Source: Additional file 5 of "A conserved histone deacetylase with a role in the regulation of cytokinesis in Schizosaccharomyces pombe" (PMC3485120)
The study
The authors ask whether the histone deacetylase Hos2p, a relative of human HDAC3, matters for cytokinesis in Schizosaccharomyces pombe. They compare wild-type cells with cells lacking hos2, with or without a low dose of latrunculin A (LatA), a drug that depolymerises actin.

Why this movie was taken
It is the wild-type, solvent-only control in a set of four movies (two genotypes, each in DMSO or 0.5 µM LatA). Living log-phase cells are perfused with liquid YES medium containing DMSO in a microfluidic chamber. They express Rlc1-GFP (green), used as a marker of the actomyosin ring. Single panel, one fluorescence channel, spinning disk confocal with a 100X objective. The paper gives one image every 30 s for this experiment; the file has 60 frames, so about 30 min if every image is included. No clock or scale bar is visible in the two frames checked.

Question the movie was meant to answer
How does the Rlc1-GFP signal behave over time, in shape, size and brightness, in wild-type cells without the drug?

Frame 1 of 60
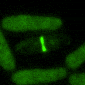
The cell in the centre has already built its cytokinetic ring. Rlc1 is the regulatory light chain of myosin II, so Rlc1-GFP reports where Myo2 and Myp2 motors gather. Here it forms one compact band across the cell middle, a ring seen edge-on. The band is about as long as the neighbouring cells are wide and has no scattered nodes beside it, so the ring is probably mature and at or near full diameter, before much constriction. Its two ends look heavier, as expected where the line of sight runs along the ring's curve at the cortex, though uneven myosin is also possible.

In fission yeast generally, cortical nodes recruit myosin and the formin Cdc12, and actin filaments draw them together into a ring. After a maturation pause the ring constricts while glucan synthases build the septum behind it, and septum growth supplies much of the inward force against turgor.

The neighbours show only diffuse signal and no ring, consistent with interphase cells. The dividing cell's cytoplasm is much dimmer; recruitment to the ring may contribute, but expression differences or autofluorescence could too.

With Hos2 present and actin undisturbed, this control tests whether the ring stays intact and closes steadily, the baseline for hos2Δ and LatA.

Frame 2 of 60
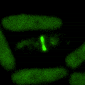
The ring holds its diameter over this interval. The Rlc1-GFP band keeps the same length, tilt and place across the cell middle, with no gaps or detached strands, so myosin stays anchored at the division site. This doesn't tell a maturation pause from early constriction: a published wild-type rate of about 0.15 µm of diameter per minute [PMC7661037] predicts less than 0.1 µm in 30 s, too little to see here.

Myosin signal looks weaker in the middle of the band, leaving the two ends more distinct, but this is probably not myosin moving within the ring. The neighbouring cells dim by 10 to 20% in the same step, so most of the drop affects the whole field, and the two ends are too saturated to show it. The remaining shape, bright ends joined by a paler bridge, suits a hollow ring viewed from the side.

The dividing cell's faint internal signal now stands out as patches on both sides of the ring. They lie away from the division plane and do not resemble cortical nodes, so organelle autofluorescence or out-of-focus signal is more likely than new ring material. The interphase-like neighbours still build no rings.

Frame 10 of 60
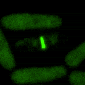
The ring has begun to constrict. It stays near full size for about the first minute of this interval, then the Rlc1-GFP band shortens steadily in every frame, and by now it has lost nearly a fifth of its length. This looks like the end of a maturation pause, though the ring's earlier history is not seen. Neighbouring cells drift slightly too, and once that is allowed for, both ends move inward by similar amounts, so the ring closes roughly concentrically. If it began near 3.5 µm, a typical diameter, the loss averages about 0.16 µm per minute, close to a published wild-type rate of 0.15 µm per minute [PMC7661037]. Underneath, motor-generated actomyosin tension probably guides the membrane inward while septum growth follows, though neither membrane nor septum is labelled.

Myosin now fills the middle of the band, which brightens by almost half while the neighbours fade slightly. Retained myosin packing onto a shorter circumference would do this; the near and far arcs of a smaller ring also come closer to focus. The ring sheds no visible strands and stays straight, while the cell's diffuse internal patches fade without forming nodes.

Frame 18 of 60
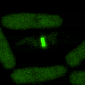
The ring keeps closing without a pause, losing a little under a fifth of its remaining diameter over these 4 min. On the assumed 3.5 µm starting diameter, that is about 0.12 µm per minute, similar to or slightly below the earlier rate, and the brighter glow around the ring may hide some of the inward movement. After allowing for neighbour drift, both ends again move inward about equally, so closure stays concentric, and the unchanged tilt suggests the ring remains held in its original plane.

The shorter Rlc1-GFP band becomes slightly thicker, with a stronger surrounding glow. Myosin is probably concentrating: in other fission yeast studies, actin decreases during closure while the total amount of myosin appears constant [PMC4932180]. Saturation hides how far density rises, and blur from the ring's curved arcs could add thickness. A slight offset along the band could reflect uneven myosin, but no strand detaches.

Neighbours dim slightly without forming rings, which suggests photobleaching rather than myosin recruitment. Septum ingrowth probably accompanies this closure, though it is unlabelled.

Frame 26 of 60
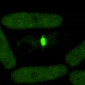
The ring keeps closing at close to its earlier pace. The Rlc1-GFP band loses just under a fifth of its length in 4 min, about 0.1 µm of diameter per minute on the assumed starting size, while its thickness grows by roughly a sixth, so the bar becomes a stubby oval. As retained myosin packs onto a shorter circumference, the saturated glow spreads outward and hides part of the inward movement, so the small apparent slowing need not be real. Saturation also fills the oval evenly, so neither an opening nor any loosening of the myosin bundle can be read inside it.

A faint tuft of myosin signal now extends outward from one end toward the cell side, in line with the division plane. It first shows about 30 s earlier, when the ring is probably more than half closed. In other work, wild-type rings start to shed fragments along the ingrowing septum once they are over half constricted [PMC11433389], and Rlc1-labelled arms projecting from constricting rings have been filmed [PMC4932180]. Shedding is therefore a good candidate, though out-of-focus signal is possible. The neighbours still form no rings.

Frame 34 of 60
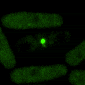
The ring is nearing the end of closure, and myosin is gathering into an almost round, compact focus. The Rlc1-GFP oval loses about a third of its length in 4 min, both ends moving inward, while its thickness shrinks slightly. On the assumed starting size that is about 0.16 µm per minute, so closure has not stalled and the bundle is not progressively loosening. Saturated glow now hides any remaining opening, so a tiny ring cannot be told from a closed spot.

The earlier tuft fades within about 2 min. Faint tails then appear on the opposite side, and a weak dot shows for one frame near the cell edge on the tuft's side. The ring may therefore be shedding short-lived myosin strands. Published work describes actomyosin bundles expelled from constricting rings as curvature rises, with Rlc1 among their components [PMC5077295], which could dispose of surplus ring material. The tails touch the focus and suit this best. The detached dot is weaker evidence, because a ringless neighbour shows similar edge spots at the same time. Actin is unlabelled, and strands drifting through focus remain possible. Most myosin stays at the division site, while septum growth probably fills the closing gap.

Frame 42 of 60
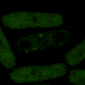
The ring finishes closing and its myosin then leaves the division site. For about 1.5 min the Rlc1-GFP focus stays compact and still shrinks by about a fifth; then it widens along the cell's long axis, breaks into two joined lobes, shrinks to one small off-centre spot, and is gone from the cell middle. This dismantling takes only about 2 min, after some 16 min of gradual closure, so it looks like a separate step: once no opening remains, the actomyosin remnant probably loses its hold on the membrane and comes apart.

Some myosin probably returns to the cytoplasm. The faint signal of the cell body, away from the division plane, brightens by about a fifth over these 4 min while the neighbours lose about a tenth to bleaching. A small change of focus could contribute, since the cell outline also becomes clearer. A weak spot now sits at the cell side near the division plane, with fainter ones along the opposite side. These could be fragments carried to the cortex, but their path is not resolved.

Myosin loss does not show that the septum is complete, and the daughters have not visibly separated.

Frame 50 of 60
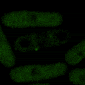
The myosin ring stays dismantled, and the two daughter cytoplasms become separate. About 2 min after myosin cleared, the faint cytoplasmic signal at the division plane drops to roughly a third of that on either side, and this dim strip persists at the same place. That suits a septum now excluding cytoplasm; the strip is too regular to be noise, although the wall itself is unlabelled.

No Rlc1-GFP band or focus returns to the cell middle in these 4 min, so clearance looks lasting rather than a brief loss of focus. What remains is a few transient spots at the cell edge. The spot beside the division plane is gone within about 30 s. A minute after clearance a much brighter one flashes for a single frame at the opposite edge, close to the plane. A weaker spot farther along that edge fades over several minutes, and late in the interval another compact spot appears there, in one daughter. These could be leftover ring material or small myosin clusters moving through focus; their short lives argue against fragments settling at the cortex.

Each daughter half keeps a round area free of signal, probably its nucleus, or possibly a large vacuole. The neighbours still form no rings.

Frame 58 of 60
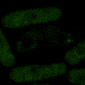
The two daughters are now probably separating. The pair stays straight until about 7.5 min after myosin cleared the division plane, then bends there by roughly 65° within a single 30 s interval and holds that angle in the next. Each daughter tilts as a unit, with a dim strip still between their faint cytoplasms. The adjacent neighbour swings round by about 8° in the same step, probably pushed by the bend, while the others barely move, which argues against general flow or drift.

In fission yeast, the glucanases Eng1 and Agn1 digest the primary septum [PMC10890454]; turgor then rounds out the new ends. So abrupt a bend suggests stored tension let go when part of the surrounding wall gave way, with the uncut side acting as a hinge. This supports reading the dim strip as a septum, though the wall is unlabelled and a remaining attachment is likely.

Rlc1-GFP forms no new ring. A pair of edge spots appears briefly on either side of the division plane, one in each daughter, and other spots come and go farther out; one at an outer tip has lasted more than a minute. Their scattered positions make leftover ring fragments less likely, but their identity is unclear.

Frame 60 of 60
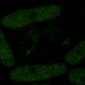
The daughters hinge further apart at the division plane. The bend deepens from about 65° to near a right angle, mostly because one daughter swings about 20° further while the other tilts less. Nearly all of this happens in one 30 s step, after which the pair hardly moves, so the hinge seems to open in jerks rather than smoothly. They open on the side away from the adjacent neighbour and stay close on the other, so a remnant of wall probably still joins them there. That fits uneven wall release, with turgor rounding the new ends and pushing them apart. The adjacent neighbour tilts a little further, as if still being pushed. Complete separation is not shown: sparse signal blurs the gap between the daughters, and the daughters dim, perhaps by tipping out of focus.

The spot at one outer tip softens as a diffuse patch appears near the other daughter's outer end. Neither resembles a ring, and autofluorescence or focus could explain them.

Without drug, this wild-type cell closes its myosin ring in one continuous course, clears it quickly, and begins separating minutes later.

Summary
Fission yeast divides with a cortical actomyosin ring. Myosin II tension, probably with septum growth behind the ring, drives closure; glucanases then cut the wall joining the daughters. At 30 s per frame, this cell starts with a ring already built at near-full width, which holds its size for about 1.5 min. Closure then runs without a visible stall for some 16 min, averaging about 0.15 µm of diameter per minute if the ring began at 3.5 µm, close to a published wild-type rate [PMC7661037]. The band has lost about a fifth by 4.5 min, is a stubby oval by 12.5 min and an almost round focus with short-lived tails by 16.5 min. From about 18.5 to 20.5 min the focus widens, splits into lobes and disappears. Within about 2 min a dim strip, probably the septum, divides the cytoplasm. About 7.5 min after clearance the daughters bend abruptly at that plane, and by 29.5 min they sit near a right angle, probably separating but perhaps still attached on one side. Neighbours build no rings. Actin, membrane and septum are unlabelled.

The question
In this undrugged wild-type cell, Rlc1-GFP goes from a straight band to an oval, then a compact focus, and finally leaves the division site. The band shortens steadily from about frame 4 to frame 37. Its middle brightens early, while neighbours bleach, so myosin density seems to rise; after that saturation prevents measurement. Frames 38 to 42 show clearance; frames 43 to 60 show no new ring. The movie answers clearly for shape and order of events, partly for size, because glow hides the last opening, and only weakly for brightness. In the solvent-only hos2Δ movie, one cell also closes its ring to a focus, which then fades in place more slowly, over about 4 to 5 min if its frames are also 30 s apart. One cell of each kind, with assembly missed here, cannot define wild-type variation or Hos2's role.

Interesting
1. A tuft and tails extend from the ring late in closure (frames 25 to 35). The ring may be shedding myosin, as described for wild-type rings more than half constricted [PMC11433389]. Confidence is moderate, since focus could mimic this; detached dots are weaker evidence, because a ringless neighbour also shows edge spots. Fast z-stacks with Rlc1 and LifeAct, across many cells, would test it.

2. The dividing cell's cytoplasm is far dimmer than its neighbours', but it brightens by nearly a third from frame 30 to 42 while they bleach, so some myosin may return from the ring. It still reaches only about a quarter of their level, and an equally dim cell without a visible ring lies at the edge of the wild-type LatA movie, so ring recruitment alone does not explain the difference; cell-to-cell expression differences seem likelier. Confidence is low to moderate, since focus may shift. Unlabelled cells and unsaturated, bleach-corrected measurement of total GFP would separate these.

3. The daughters hinge open on one side in two abrupt steps (frames 56 to 57 and 58 to 59), which suggests uneven, sudden wall release. A divided neighbour in the wild-type LatA movie hinges just as abruptly, within two frames. Confidence is good for the bend, low for its cause, since crowding or flow may bias it. Calcofluor imaging of isolated cells, with eng1Δ and agn1Δ compared, would show whether wall release sets the opening side.

